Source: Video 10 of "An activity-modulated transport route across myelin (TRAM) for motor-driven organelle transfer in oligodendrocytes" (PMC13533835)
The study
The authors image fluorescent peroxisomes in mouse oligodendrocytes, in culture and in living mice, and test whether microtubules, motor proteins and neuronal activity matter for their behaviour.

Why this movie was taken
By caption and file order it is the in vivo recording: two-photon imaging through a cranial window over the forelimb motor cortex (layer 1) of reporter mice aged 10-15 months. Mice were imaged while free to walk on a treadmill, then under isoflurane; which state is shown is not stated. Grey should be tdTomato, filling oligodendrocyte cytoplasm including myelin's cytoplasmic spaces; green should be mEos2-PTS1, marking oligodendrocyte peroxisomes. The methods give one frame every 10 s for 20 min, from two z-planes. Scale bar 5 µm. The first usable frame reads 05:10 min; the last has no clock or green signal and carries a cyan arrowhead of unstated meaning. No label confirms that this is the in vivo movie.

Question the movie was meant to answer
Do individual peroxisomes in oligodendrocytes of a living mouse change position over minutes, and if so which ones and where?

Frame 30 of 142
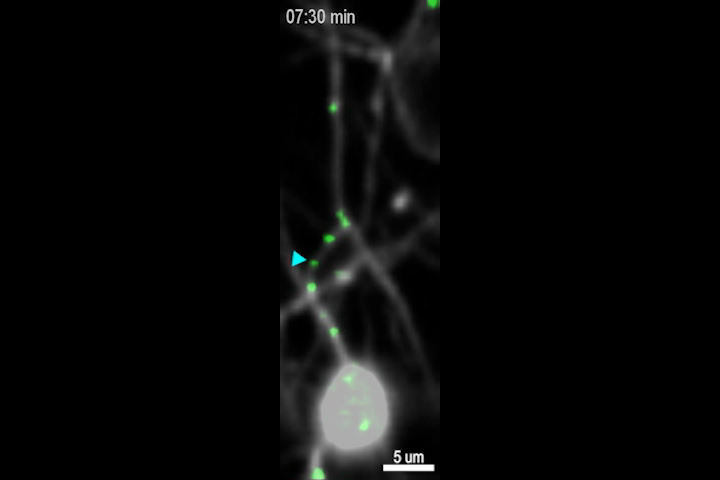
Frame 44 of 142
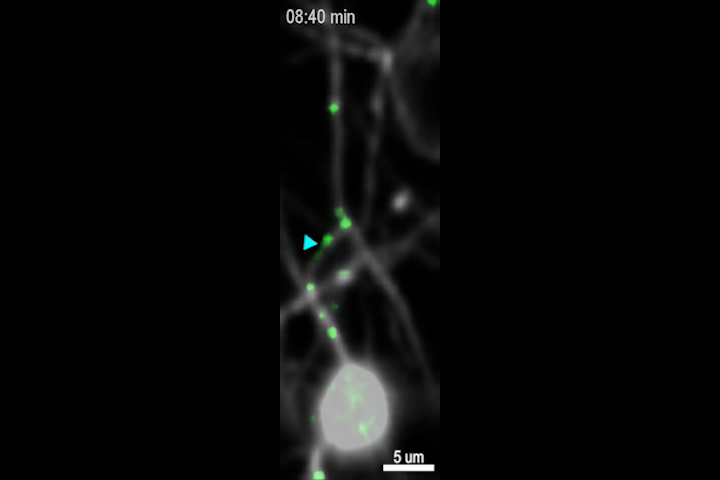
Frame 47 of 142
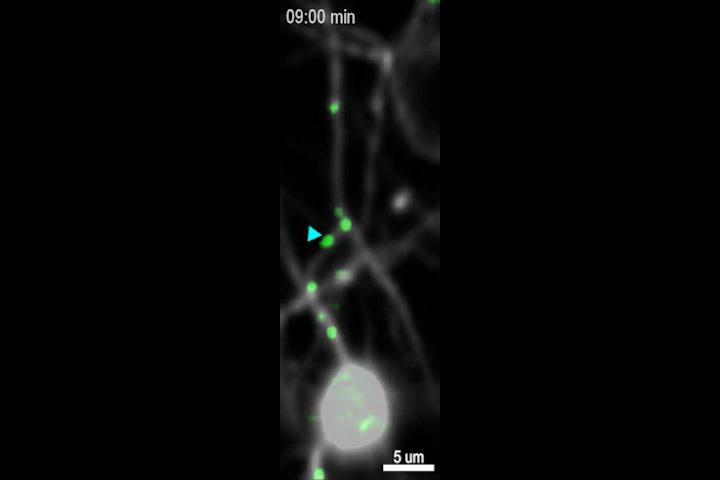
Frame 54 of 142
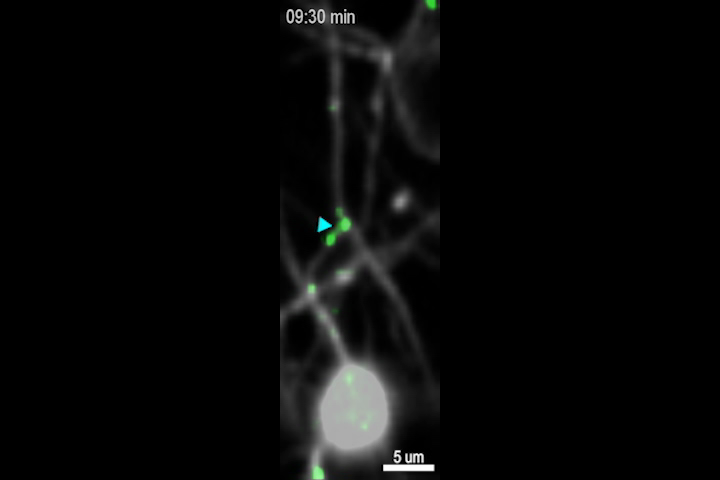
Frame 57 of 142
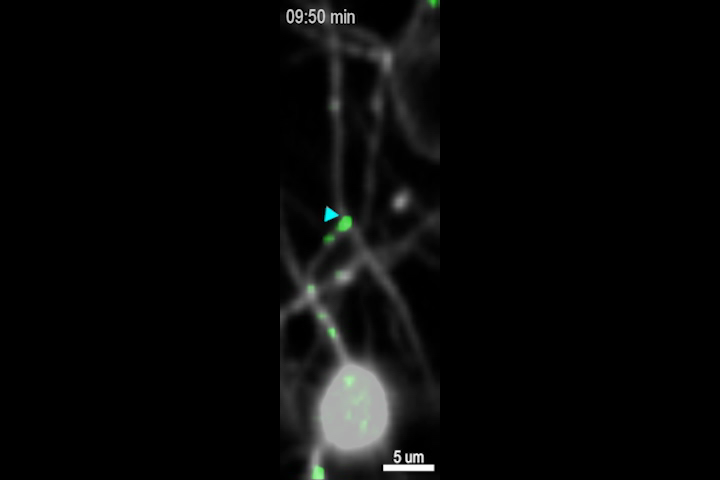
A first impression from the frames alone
One peroxisome, or a relay, travels outward from a process into a putative sheath while its neighbours stay parked. Seen: an mEos2-PTS1 spot appears in an empty branch stretch at 07:30. It is followed to a branch resident, the junction, a free spot in the sheath at 12:50, the sheath resident at 14:00 and a more distal site at 15:00. Other process peroxisomes keep their sites. The route is roughly 22 um; steps average about 0.1-0.3 um/s but net progress is only about 0.05 um/s. Known: motor-driven peroxisome runs on microtubules occur in other cells. Inference: intermittent motor engagement carries a rare mobile organelle from the process into myelin's cytoplasmic channel of a mature oligodendrocyte. Continuous identity is not established, because the spot overlaps residents and is very faint at 13:30-13:50 and 14:30.

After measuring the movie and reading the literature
One peroxisome moves outward, probably into myelin
In one movie, probably from a living mouse's cortex, a single peroxisome-sized spot moves in stops and starts about 22 micrometres outward from near an oligodendrocyte's cell body into what looks like a myelin sheath, while seven marked neighbouring spots stay put; the authors filmed and marked this themselves.

What cannot be tested comes first. This file contains no label for myelin or axon, no drug or motor disruption and no photoconversion, so the sheath, the cause and the identity of the organelle across its halts all remain inference. Everything below concerns one event in one cell in one movie.

Most peroxisomes on this oligodendrocyte's path sit still: seven residents keep their sites for ten minutes. One spot does not. Reduced to 60 real time points and laid out as a kymograph, it leaves the region of the first branch point, follows the branch, passes the junction and goes up a long straight process: 22 um in 7.5 minutes, in steps of about 0.15-0.25 um/s separated by halts of up to three minutes.

The observation holds. The grey image is a single still picture and cannot show drift, but five parked spots stray less than 0.5 um. Sites on the path that are otherwise empty light up once, in outward order, and smeared images at 08:40, 12:40 and 14:10 catch the spot in passage. The links at 13:40, 13:50 and 14:30 are faint, and 14:30 shows two faint dots.

Whether it is one organelle is less sure. The branch-point cluster dims from 126 to 40 units as the spot appears; the branch resident and the junction brighten while it should be there and are dimmer afterwards. But the distal resident shows no gain at 14:00, and the junction dims about a minute after the spot has left. Residents also flicker without visitors. I put one organelle throughout at 60% and a relay at 30%.

Motor transport on microtubules is the sensible reading, because nocodazole reduced the fraction of moving peroxisomes in the paper's cultures, but it was not tested here. Movers passing parked neighbours were measured in two of five other movies, both culture, one of them running towards the soma.

It is not a new finding. The authors' arrowhead follows this very spot, and their text reports sparse, stop-and-go movement, soma-sheath transport in culture and about 20% motile myelin peroxisomes in awake mice. I could read Fig. 3 only through its legend, because no figure image was available. Neurons show similar sparse long-range runs. What remains is a set of numbers for one track; the idea of way-stations is weak and partly contradicted by the brightness data.

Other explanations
1. Relay: a different organelle leaves than arrived. For: full overlap for 5 time points at the branch resident and 18 at the junction; the junction's late drop and absence of a distal gain. Against: nothing decisive. About 30%.
2. Several stationary spots passing through focus. For: two z-planes, strong flicker, weak links at 13:40, 13:50, 14:30. Against: outward order, one-time occupancy, linking smears, and no strong correlation among separate residents (|r| <= 0.33). About 5%.
3. Drift or registration. Against: residents within 0.5 um while the spot moves 22 um. Under 1%. Movement of the process itself cannot be checked (static grey image).
4. Display or editing artefact: blended frames, held last time point and clipping exist but do not make the track. About 2%.
5. The straight process is an ordinary process rather than a sheath (about 25-30%), or a strand of another cell (under 5%; the spot passes the junction without an obvious break, though it is merged there for 3 min).
6. Diffusion: against it are outward steps of 1.4-2.4 um per 10 s beside neighbours jittering about 0.1 um. About 3%.

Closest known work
Nearest: the source, PMC13533835 (opened): same reporter, organelle, stop-and-go behaviour, soma-sheath transport in culture and motility in vivo, with this event shown and marked in Video 10. Left over: only the numbers for this one track. PMC6307868 (opened, passages): cultured hippocampal neurons, about 10% of peroxisomes make microtubule-driven long-range movements; different cell, not in vivo. Not opened, abstracts only: PMC5888202 (MIRO1 and peroxisome motility); PMC6006989 (Mbp mRNA transport in zebrafish oligodendrocytes). Searches found no other paper on peroxisome passage from process to sheath in vivo; that is a limited, abstract-level search.

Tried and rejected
Drift from the grey channel: impossible, one static image. Whole-field focus or bleaching as the cause of the traveller's fading: rejected because the distal resident brightened meanwhile; local z-movement remains possible. Order probability (1/8!): withdrawn as a formal test because sites were chosen from the track and two overlap. Brightness bookkeeping as proof of one organelle: rejected because of the distal and junction mismatches. Preference for stopping at residents: n = 1, untestable. Blob tracking in the nanofibre movie gave mainly noise, so its negative is not counted.

